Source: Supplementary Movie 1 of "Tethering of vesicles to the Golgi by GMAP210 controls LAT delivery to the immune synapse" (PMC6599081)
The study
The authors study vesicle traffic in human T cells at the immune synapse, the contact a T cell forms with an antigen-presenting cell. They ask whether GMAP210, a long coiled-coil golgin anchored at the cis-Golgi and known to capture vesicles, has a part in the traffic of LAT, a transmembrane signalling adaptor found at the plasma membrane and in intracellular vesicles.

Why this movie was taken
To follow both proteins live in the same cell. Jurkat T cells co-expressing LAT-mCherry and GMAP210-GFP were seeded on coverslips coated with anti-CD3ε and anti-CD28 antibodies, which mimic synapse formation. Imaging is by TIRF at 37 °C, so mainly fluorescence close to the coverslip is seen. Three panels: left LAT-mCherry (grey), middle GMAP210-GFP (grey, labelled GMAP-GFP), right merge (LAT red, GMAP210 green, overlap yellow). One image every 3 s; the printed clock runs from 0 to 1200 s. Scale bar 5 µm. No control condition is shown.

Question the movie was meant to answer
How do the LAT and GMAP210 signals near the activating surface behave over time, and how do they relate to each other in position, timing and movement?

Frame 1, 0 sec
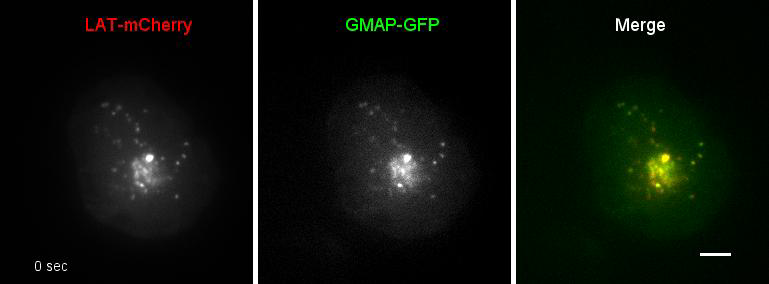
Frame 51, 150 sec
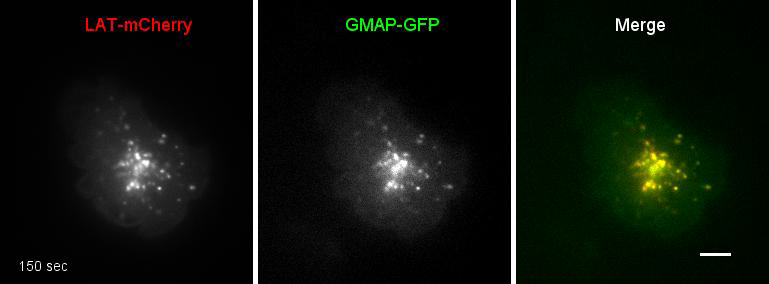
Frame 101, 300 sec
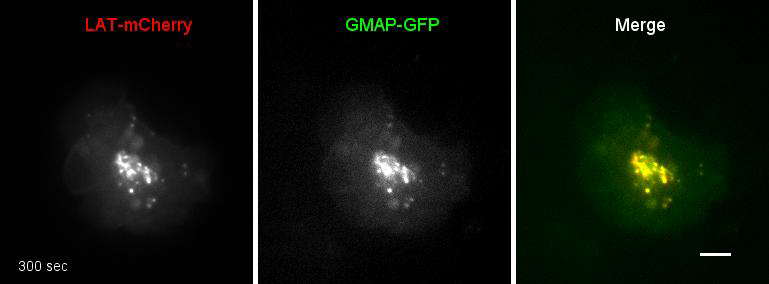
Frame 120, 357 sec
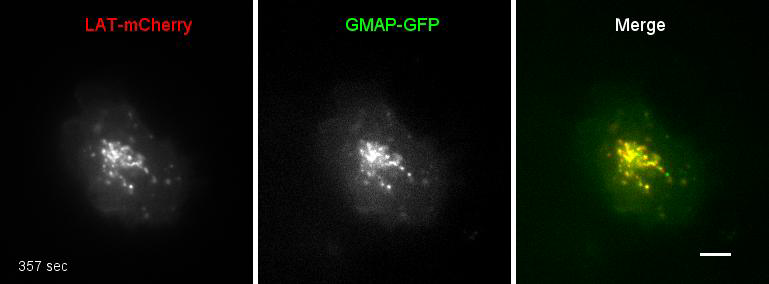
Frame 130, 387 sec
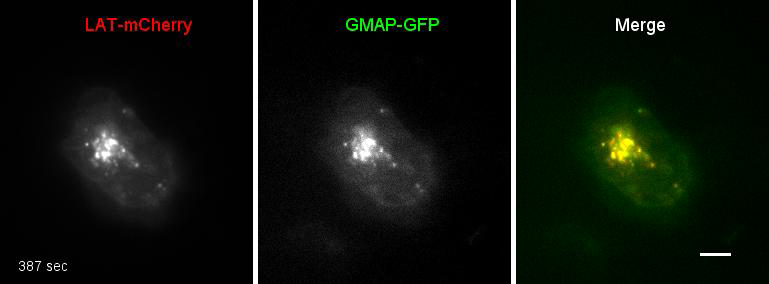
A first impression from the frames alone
GMAP210 rides on mobile, far-ranging LAT carriers as well as sitting at the Golgi. Seen: sharp GMAP210 puncta that also carry LAT lie far from the core at 0, 375, 582, 855 and 1062 s, and some change place between images. Established: GMAP210 is regarded as a cis-Golgi-anchored golgin that captures vesicles arriving at the Golgi. Inference: a golgin travelling with the cargo carrier does not fit a fixed tether waiting at the Golgi. It could mark moving mini-Golgi elements, vesicles already tethered to GMAP210-bearing membrane, or GMAP210 bound directly to the carriers by its curvature-sensing end. Overexpression and bleed-through remain serious alternatives.

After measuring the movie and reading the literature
Golgi tether GMAP210 signal travels with LAT vesicles
In one filmed T cell, small moving dots far from the Golgi carry the signalling protein LAT and also glow in the GMAP210 channel; the source paper already reports this, and without a single-colour control, colour leakage cannot be excluded.

What cannot be tested comes first. There is one cell, one movie, and no single-colour control; the one internal test for colour leakage went partly against the claim.

GMAP210 is usually described as a tether fixed to the cis-Golgi. The first reader saw GMAP210 dots carrying LAT far from the Golgi cluster. The dots are there. More than 4 um from the core centre, 3506 of 3747 clear GFP detections (93.6%) carry a LAT spot; beyond 8 um, 812 of 871. Rotating positions about the core gives 8.5%, and LAT from 100 frames later 13%. Panels are registered to about 0.1 px.

The dots move together: in half of 335 tracks LAT is present at every point, and intensities co-vary (median r 0.81). But long journeys are rare: 25 of 335 tracks exceed 2 um net and 2 exceed 3 um. The clearest leaves the core flank at 105 s and covers 3.8 um in 42 s. 'Far-ranging' fits their position better than their tracked travel.

Is the green GMAP210? LAT-rich membrane ruffles are visible in the GFP channel, where the authors say GMAP210 was never seen. Their green-to-red ratio, 0.67 (0.48-0.87), overlaps that of puncta, 0.85. None of 148 tracks is LAT-only. Extra cytosol in a ruffle could do this too. On the other side, ratios differ persistently between puncta (odd/even r 0.54, 58 tracks), though different evanescent depths might contribute. Outside this movie, the paper shows both proteins on small vesicles by immunogold and with endogenous GMAP210 in TIRF, and the later paper reports LAT-mCherry not moving with Rab6-GFP. Confocal images of endogenous GMAP210 show it mainly at the Golgi. I put a real GMAP210 pool at 60% and leakage as main source at 27%.

The membrane's identity and the mode of attachment are untested. GMAP-210 on peripheral ERGIC elements, some poor in GM130, is established in HeLa cells, so the GM130 comparison does not exclude them.

The finding is not new. The movie's title, the Results and Fig. 2f state and magnify this co-movement, a referee discussed it, and the 2021 paper repeats it. What remains is measured distances and tracks, which sit badly with the Golgi-anchored coil drawn in Fig. 9, and a visible ruffle that asks for a LAT-mCherry-only control.

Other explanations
Origins of the distant green, adding to 100% with the preferred 60%:
1) LAT-mCherry leakage as the main source: about 27%. For: ruffles visible in green, ratio floor, 0 of 148 tracks LAT-only, narrow ratio range. Against: persistent ratio differences, reported Rab6-GFP result, separate 491 and 561 channels. The ruffle test is not decisive: a ruffle holds extra cytosol with free GFP, and its interval is wide.
2) Autofluorescent or lysosomal granules bright in both channels: about 5%; no unlabelled control.
3) Overexpression condensates: about 3%. Known for GMAP210-GFP (PMC7589415); LAT, a transmembrane protein, on 93.6% of detections argues for membrane.
4) Other or mixtures: about 5%. Drift, misregistration and chance overlap are excluded as main causes.
Identity of the membrane if the green is real (not tested): post-Golgi LAT vesicles as the authors propose; peripheral ERGIC or early-Golgi elements, known to carry GMAP-210, some with little GM130 (PMC4406126); moving Golgi fragments, made less likely by the paper's GM130/CTR433 data. I cannot rank the first two.

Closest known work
Nearest: PMC6599081 (opened; source), same movie and same claim. Left as new: only the measured distances, tracks and the visible ruffle in the GFP channel. PMC7916135 (opened, text only): same group, live TIRF; LAT spots move to the periphery and backward together with GMAP210-GFP and VAMP7-GFP, not with Rab6-GFP. Same result with a better comparison. PMC4406126 (opened): endogenous GMAP-210 in peripheral ERGIC puncta and tubules in HeLa, so GMAP210 away from the Golgi is established; fixed cells, no LAT in passages read. PMC7589415 (opened): condensates of overexpressed GMAP210-GFP; no LAT in passages read. PMC2602600 (opened): GMAP210 anchors IFT20 at the Golgi; no mobile carriers in passages read. PMC4961469, PMC5267433 (search openings only): capture of vesicles or curved membranes by GMAP-210.

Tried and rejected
High-pass G/L at the cell margin, 1.03 against 0.99 in puncta: looked like proof of leakage, but cell edges and cytosolic GFP inflate it; replaced by a ridge-profile test, 0.67 against 0.85, suggestive only. Threefold ratio spread between tracks, 0.50 to 1.81: not kept as stated, because excluding saturation and neighbours leaves 0.60-1.43 in 58 tracks with moderate reliability. Variance components gave only 25% of ratio variance between tracks. Directed outward transport: 34 out, 22 in, not convincing. Red-green lead or lag: about 0.13 s with large scatter, no biology claimed. Permissive-threshold nulls of a check replaced by same-threshold nulls. The script of a check crashed before saving tracks; rebuilt in a check.

